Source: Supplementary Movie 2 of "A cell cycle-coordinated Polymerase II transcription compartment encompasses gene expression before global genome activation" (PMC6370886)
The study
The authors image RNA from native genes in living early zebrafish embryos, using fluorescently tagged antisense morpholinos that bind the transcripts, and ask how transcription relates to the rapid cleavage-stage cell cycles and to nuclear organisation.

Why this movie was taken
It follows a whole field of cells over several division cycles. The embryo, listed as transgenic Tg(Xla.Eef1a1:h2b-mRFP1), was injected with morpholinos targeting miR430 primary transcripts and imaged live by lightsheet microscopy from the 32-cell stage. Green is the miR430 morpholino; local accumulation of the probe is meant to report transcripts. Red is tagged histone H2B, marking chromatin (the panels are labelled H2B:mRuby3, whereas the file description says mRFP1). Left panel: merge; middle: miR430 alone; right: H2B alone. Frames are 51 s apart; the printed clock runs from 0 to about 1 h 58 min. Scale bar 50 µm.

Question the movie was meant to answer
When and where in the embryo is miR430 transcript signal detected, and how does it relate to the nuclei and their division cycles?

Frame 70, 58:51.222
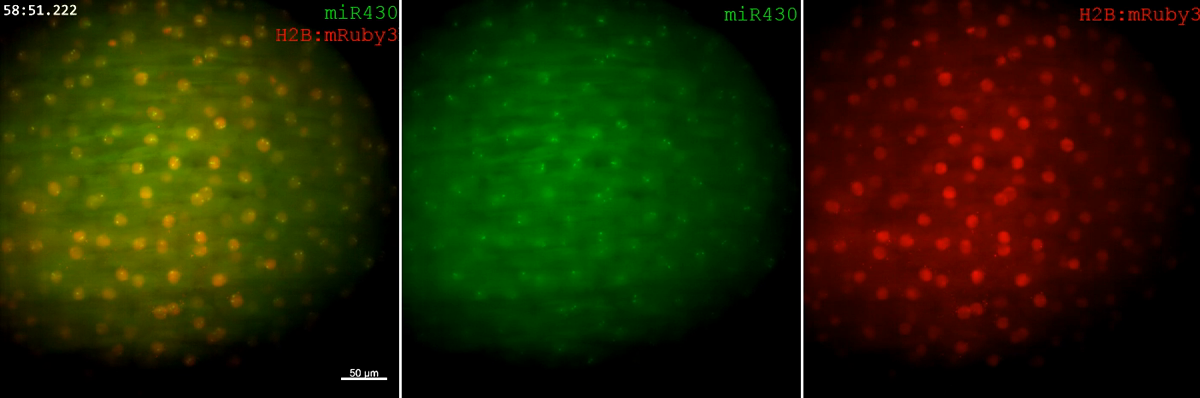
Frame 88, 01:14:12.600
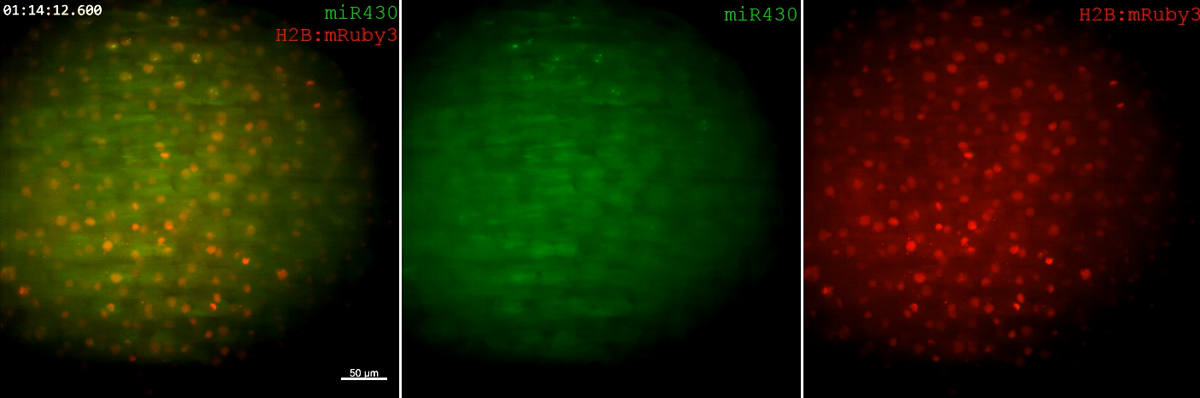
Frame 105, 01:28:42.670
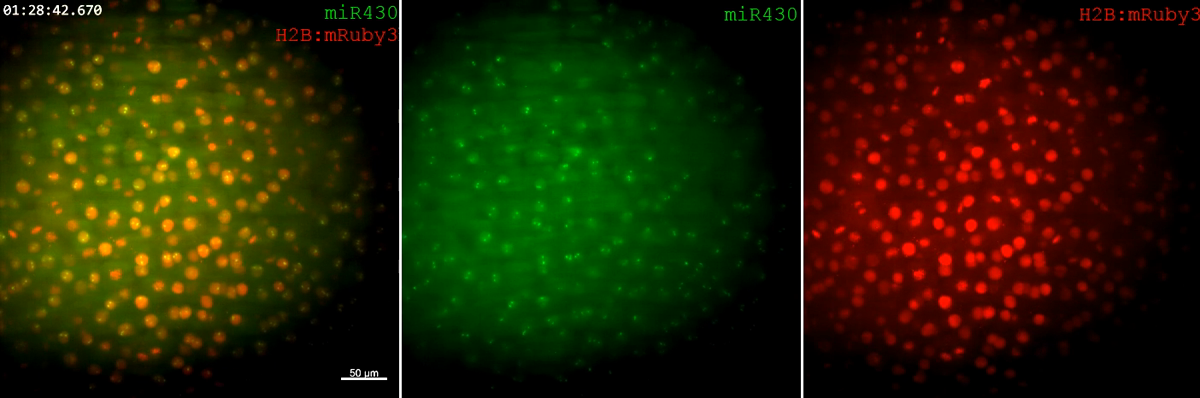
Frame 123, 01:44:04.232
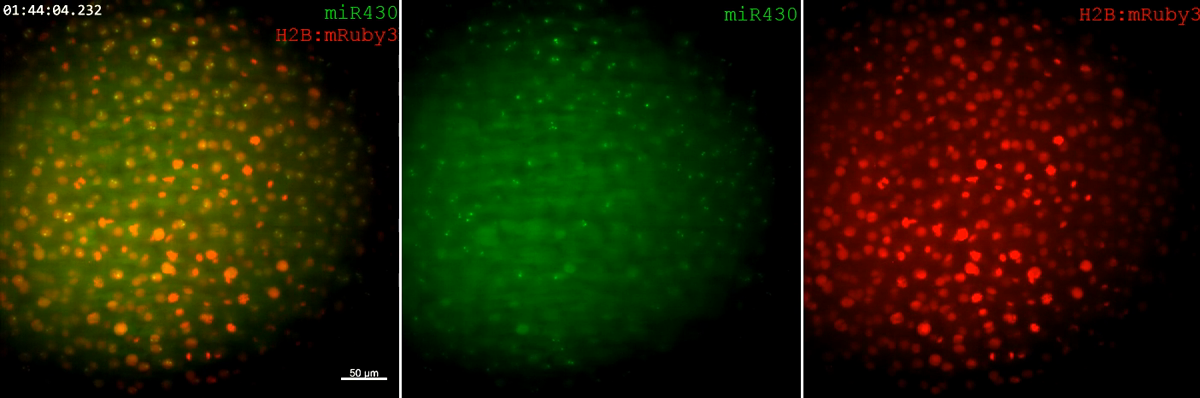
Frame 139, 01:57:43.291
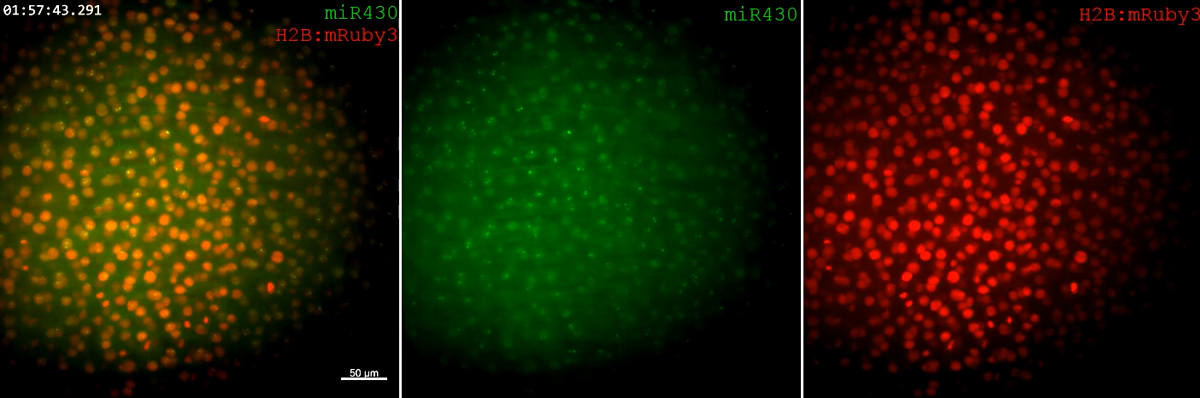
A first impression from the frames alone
MiR430 foci fade inside round, still-growing nuclei before mitosis, but only when interphase is long. Cells that condense early (before about 87 min) keep strong foci until condensation. In cells that stay in interphase past about 94 min, the foci weaken while H2B still marks a round, enlarging nucleus. The same decline returns on the leading side at the end of the movie, while foci on the late side still strengthen. Bleaching or probe exhaustion would hit both sides alike, so the decline belongs to each cell. Inference: the locus may fire a burst of limited length after each mitotic exit, with mitosis normally cutting it short. Alternatives are transcript release or processing, feedback on the gene cluster, or silencing linked to its replication. Mitotic disassembly of transcription bodies is known, but it cannot explain loss in an uncondensed nucleus.

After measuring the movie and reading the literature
Gene-activity spots fade before division in slow-cycling cells
In early zebrafish embryos, glowing spots of newly made miR430 RNA usually last until chromosomes condense, but in most of the cells with the longest interphases (17 of 24 tracked) they lose half their brightness more than 3 minutes earlier, and typically about 6, while the nucleus still looks uncondensed; what makes them fade is untested.

In the early zebrafish embryo each nucleus carries a pair of bright miR430 RNA spots in interphase that disappear around mitosis. The first reader proposed that when interphase is long the spots fade earlier, in a round, growing nucleus, because the locus fires a burst of limited length. I could not test the cause: no movie here shows replication or polymerase together with miR430 and chromatin.

The fading itself holds. In Movie 2, spots lost half their peak at least four frames (3.4 min) before condensation in 28 of 83 tracked nuclei, and this depends on how long they have: 2 of 26 when condensation follows onset by 11 frames or less, 17 of 24 when it takes 19 or more. Removing doubtful tracks gives 2 of 24 and 15 of 19. In 24 of 31 early-fading nuclei, H2B area did not shrink meanwhile; in 7 it did. Movie 1, a second embryo, gives 12 of 129 in short and 22 of 23 in long interphases. Strips show it by eye, although one of nine late strips is probably mis-tracked. At the movie's end the youngest spots rise while older ones fall, which excludes bleaching. A leading-side effect was not seen along the vertical axis.

The early loss is partial. At a 25% level only 15 of 80 and 22 of 177 nuclei pass the same test, so dim remnants often last close to condensation.

The burst interpretation is only partly supported. Half-maximum duration levels at about 12 and 10 minutes, but at 25% Movie 2 shows no preference for a cap, its cleaned tracks favour a straight line, and loss follows condensation more than onset. The paper's own plots rise to about 16 min in controls and 24 min with chk1. An ending tied to S-phase completion fits as well or better. Diffuse nuclear green does not rise during fading and also appears with mismatch probe, so it is no evidence for release.

The source paper plots growth and shrinkage of foci (Fig 6c; Supp Fig 5b), and some of its lineage bars end before the cycle does. Its phase-aligned analysis stops at 256 cells. The nearest paper opened, a 2025 review, says such bodies disassemble toward the end of the cycle; Ugolini et al. place it at nuclear envelope disassembly, with whole-cycle images I could not view. What remains new is the single-nucleus timing, and that early fading appears as interphase lengthens, in two embryos. A replication marker with miR430 in long interphases would decide the cause.

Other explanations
1. Cell-cycle-coupled ending (~45% as trigger). For: Movie 2 coefficients at 25%; paper's S-phase correlation r=0.76; chk1. Needs PCNA plus miR430 in long interphases: cannot be run here.
2. Fixed-length burst from onset (~20%). See above.
3. Embryo-wide switch at one time (~15%). For: in Movie 2 long nuclei half-fall clusters near frames 107-109, and its spread (SD 3.3 frames) is hardly wider than that of duration (2.9). Against: foci return next cycle; older fall while younger rise.
4. Transcript release into the nucleus (contribution not shown). Diffuse green is flat through the fade (20, 22, 21), scales with H2B in most frames sampled (slope ~0.15), and similar diffuse nuclei appear with mismatch probe (Fig 1b), so it looks largely non-specific.
5. Bleaching or probe exhaustion (<5%): younger foci strengthen in the same frames.
6. Focus or depth loss (<5%): paper states projections of 200-300 slices; H2B stays bright.
7. Prophase misread as interphase (~15% for short gaps). Paper's prophase is ~2-3 min; the ~6 min gaps exceed it. The small gaps at 25% do not.
8. Bias: gap and onset-to-condensation share the condensation time, inflating their correlation. Birth-based interphase gives a weaker link (rho 0.54, n=66; 0.71, n=50 cleaned).

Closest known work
Nearest: PMC12224900 (review, opened at passages): bodies 'disassemble toward the end of the cell cycle, when RNA has accumulated', linked to burst-like transcription. Left as new: per-nucleus timing against condensation, and that early fading appears only as interphase lengthens.
PMC6370886 (source, opened): growth/decay curves and length correlations, as above.
PMC11021188 (Ugolini 2024, opened at passages twice): mir430 bodies by Ser2P and MOVIE over whole cycles to 1,024 cells; disassembly at nuclear envelope disassembly. Its Extended Data show complete cycles that I could not view and may already display the fade.
PMC6803375 (Sato 2019, opened at passages): Ser2P/miR-430 foci grow as H3K27ac fades; Ser2P/miR-430 fading before mitosis not in those passages.
PMC13680386 (opened at passages): desynchronisation at cycle 10 with rising Ser2P foci volume; no lifetimes there.
Kuznetsova 2023 not found by search and not read.

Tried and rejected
Bleaching, probe exhaustion, drift, spliced frames and green saturation. Focus loss. Release into the nucleus: no measurable rise. Leading-side effect: none along the vertical axis. Strict fixed duration: favoured at half-maximum, not at 25% in Movie 2, so my earlier reliance on the plateau is withdrawn. Position and brightness have small effects on the gap (x rho 0.09, n.s.; y 0.23, p=0.03; amplitude 0.27, p=0.01). Anaphase alignment is noisy.

